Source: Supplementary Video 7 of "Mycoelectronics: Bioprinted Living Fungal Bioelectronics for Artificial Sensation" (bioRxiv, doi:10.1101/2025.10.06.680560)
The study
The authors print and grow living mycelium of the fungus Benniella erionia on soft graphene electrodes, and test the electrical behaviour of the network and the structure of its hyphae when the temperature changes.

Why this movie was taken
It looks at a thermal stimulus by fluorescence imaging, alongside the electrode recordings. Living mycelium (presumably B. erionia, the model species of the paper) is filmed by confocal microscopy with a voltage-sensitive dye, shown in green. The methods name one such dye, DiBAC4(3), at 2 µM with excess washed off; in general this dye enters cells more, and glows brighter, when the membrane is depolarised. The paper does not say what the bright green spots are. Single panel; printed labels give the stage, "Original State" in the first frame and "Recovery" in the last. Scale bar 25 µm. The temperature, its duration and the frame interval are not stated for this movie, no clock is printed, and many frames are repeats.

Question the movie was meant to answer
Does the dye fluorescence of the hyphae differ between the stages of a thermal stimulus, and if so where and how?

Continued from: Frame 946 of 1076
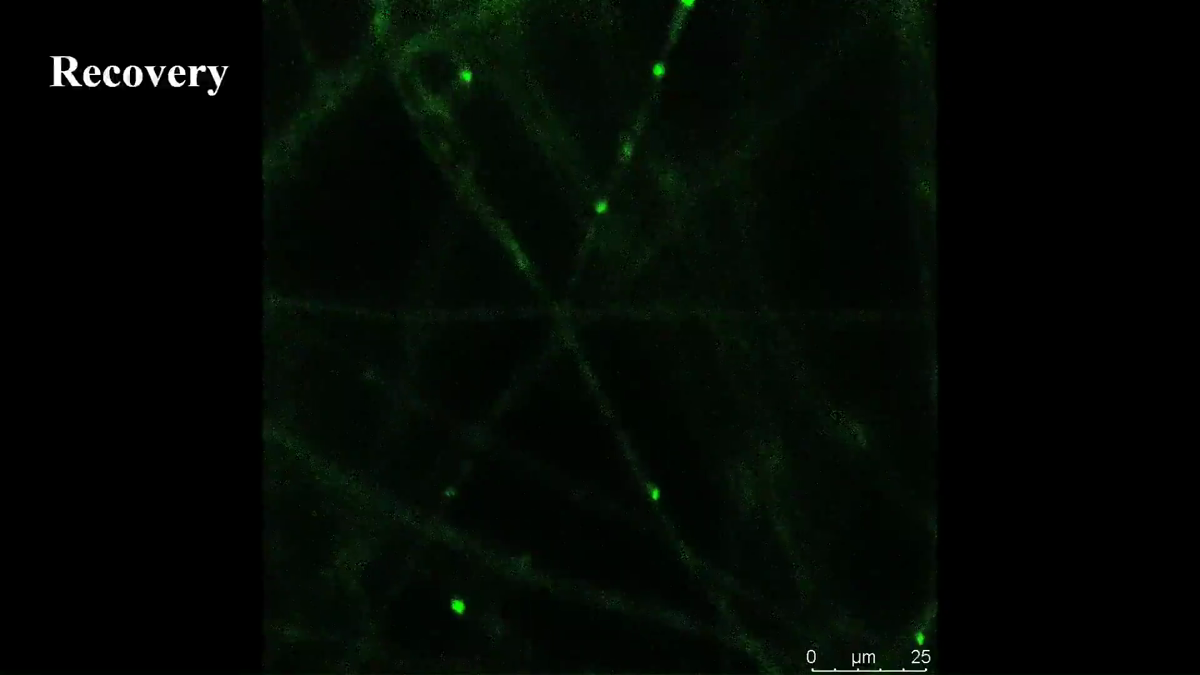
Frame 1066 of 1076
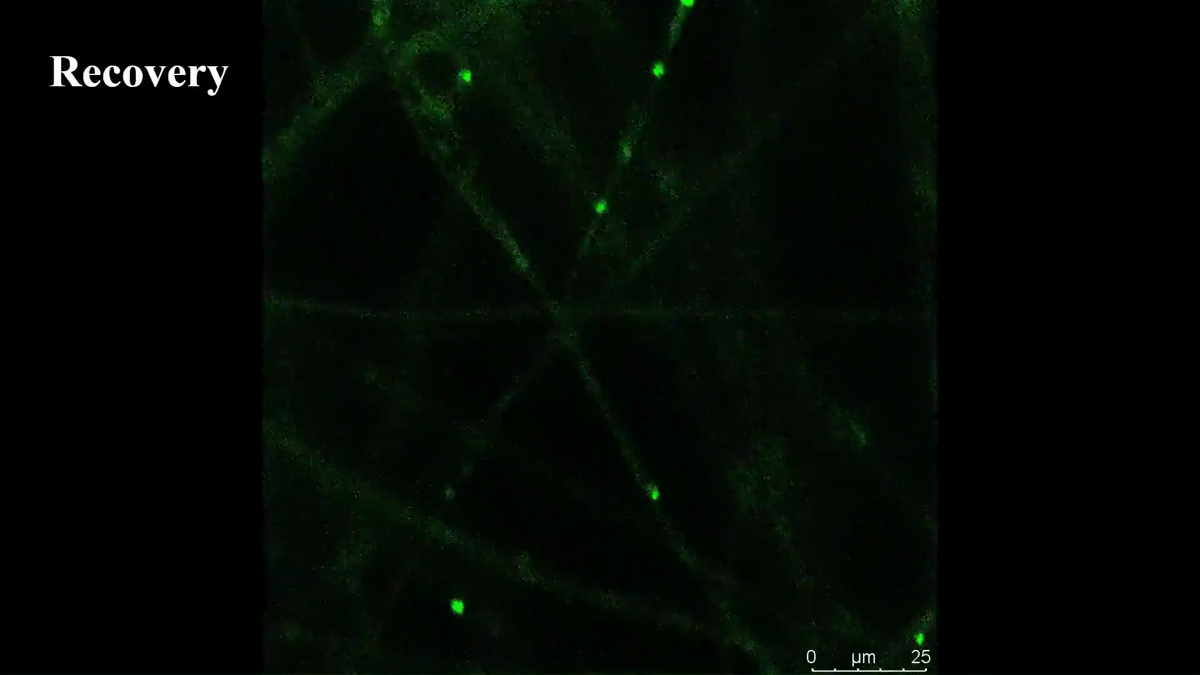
The mycelium ends the movie in the same steady recovered state. The shafts stay level, the spots decline by only a few per cent, and the spots keep their places. No late depolarisation or delayed loss of hyphal structure appears.

Across the movie, dye signal falls nearly to nothing under the heat-shock label and returns during recovery. In the fall, shafts, spots and background shrink in proportion, with the lower far side slightly ahead; in the return, that side comes back last. The loss is opposite to heat-induced depolarisation if the dye is DiBAC4(3), and too complete and too general for hyperpolarisation alone. Weakened emission from hot dye, focus lost on a tilted sample or light lost along the optical path could each contribute. The end state is not quite the original: shafts average slightly brighter, unequally between hyphae, while the gaps and several spots are dimmer, probably because the focal plane moved or dye was rearranged. A voltage-insensitive dye heated the same way, or electrode recordings aligned in time, could separate these. The surviving pattern shows no gross damage, but does not by itself prove the hyphae remain alive.

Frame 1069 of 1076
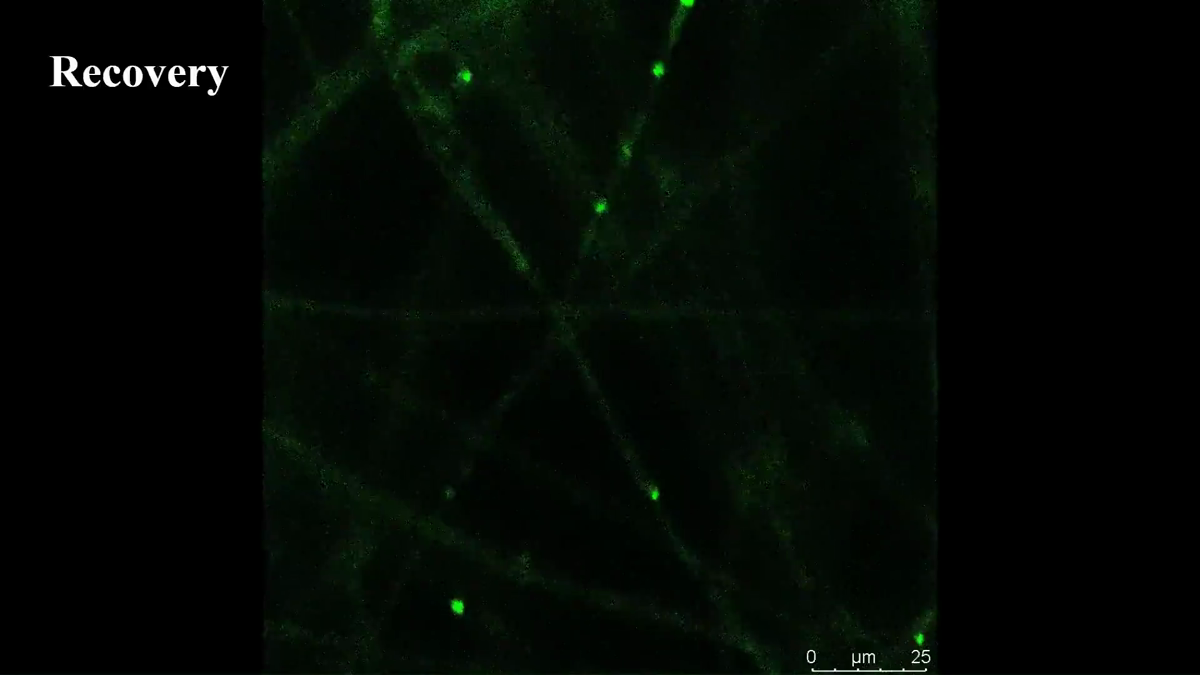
The mycelium stays in its recovered state, with no visible voltage event. The spots keep their places and brightness, including the row along one hypha, while the long diagonal and horizontal hyphae differ only in grain, with no lasting gain or loss of dye signal and nothing travelling through the crossing. The hypha between the lowest spot of the row and the crossing looks slightly more broken up, but this is within the flicker of such a weak signal and does not indicate dye leaving the cytoplasm.

So few consecutive frames, possibly repeats of one scan, add almost nothing about slow processes. A dye such as DiBAC4(3) redistributes over seconds to minutes, so a small or brief voltage change could pass unseen here. The reading of a reversible, network-wide loss of fluorescence, not clearly attributable to voltage, therefore stands as before.

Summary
The mycelium is a network of walled hyphae. In fungi generally, proton pumps keep the membrane negative inside. If the dye is DiBAC4(3), depolarisation should brighten hyphae and hyperpolarisation should dim them. No clock is printed, so times are frame numbers; a new scan appears about every ten frames.

In the original state (frames 121–314), shafts carried faint, steady signal and compact spots were bright. The "5 s Heat Shock" label appeared at 315. From about 330, shafts, spots and the background between hyphae faded together and in proportion: about 15% lost by 367, 40% by 391, 55% by 409, 70% by 427, 90% by 451 and nearly all by 479. The lower part of the field, farthest from the broad upper hyphae, faded slightly ahead. "Recovery" appeared at 499, but the field stayed dark until about 580–600. Signal then returned first on the side with the broad upper hyphae and crossed the field over roughly 40–60 frames, becoming level at about 800–830.

This order was shared by unrelated hyphae and the gaps between them, so it was not a signal travelling along a filament. Hyphae regained their courses without gross damage.

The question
Yes, fluorescence differs between stages, but the movie answers the question only partly. Signal is almost absent at 479–580 and largely restored by 830. The difference affects the whole field. Spots did not fade later than shafts; the brightest only seemed to, because they were near saturation.

The movie does not show that membrane voltage caused it. The direction opposes depolarisation. Hyperpolarisation should spare bound dye, and in yeast it lowered DiBAC4(3) signal by only about 25% (PMC11323469). Weaker emission from warm dye is also doubtful as the sole cause, since even a dedicated thermal probe changes by about 4% per degree (PMC5942359). Focus lost on a tilted sample would explain the side-to-side order and the altered final pattern, but not the proportional fade without broadening of the spots; a loss of light along the optical path would explain the latter. These remain unresolved. Labels do not establish the temperature or when heating began and ended, the scan interval is unknown, and there is no unheated or voltage-insensitive control.

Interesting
First, spots and hyphae drift together by about 0.9 µm over the movie, beginning before heating, while spots keep their positions along the hyphae to within less than a micrometre. This suggests anchored compartments or wall-bound dye rather than freely carried vesicles. Confidence is moderate. Timed imaging with lipid-droplet, vacuole and wall stains could test it.

Second, the end state differs from the start. Shafts average about 8% brighter, the gaps about 30% darker, the broad upper hyphae gain contrast, and the oblique hypha leading from the crossing past the row of spots loses about a third. The small spot on the thin hypha ends at about half its signal, and the spot on the long diagonal hypha and the middle one of the row at about 70%. The altered pattern is already there when signal returns, so it arose around the dark interval. A changed focal plane is likelier than a lasting depolarisation, with moderate confidence. Unsaturated z-stacks before and after heating, with unheated controls, would decide.

Third, the brighter stretch of the long diagonal hypha ends rather sharply before the crossing, both before and after heating. It could mark a cross-wall, a change in cytoplasmic content or the hypha leaving the focal plane. The pattern is fairly certain, its cause is not. Wall staining and z-stacks could identify it, and local photobleaching could test whether cytoplasm is continuous there.

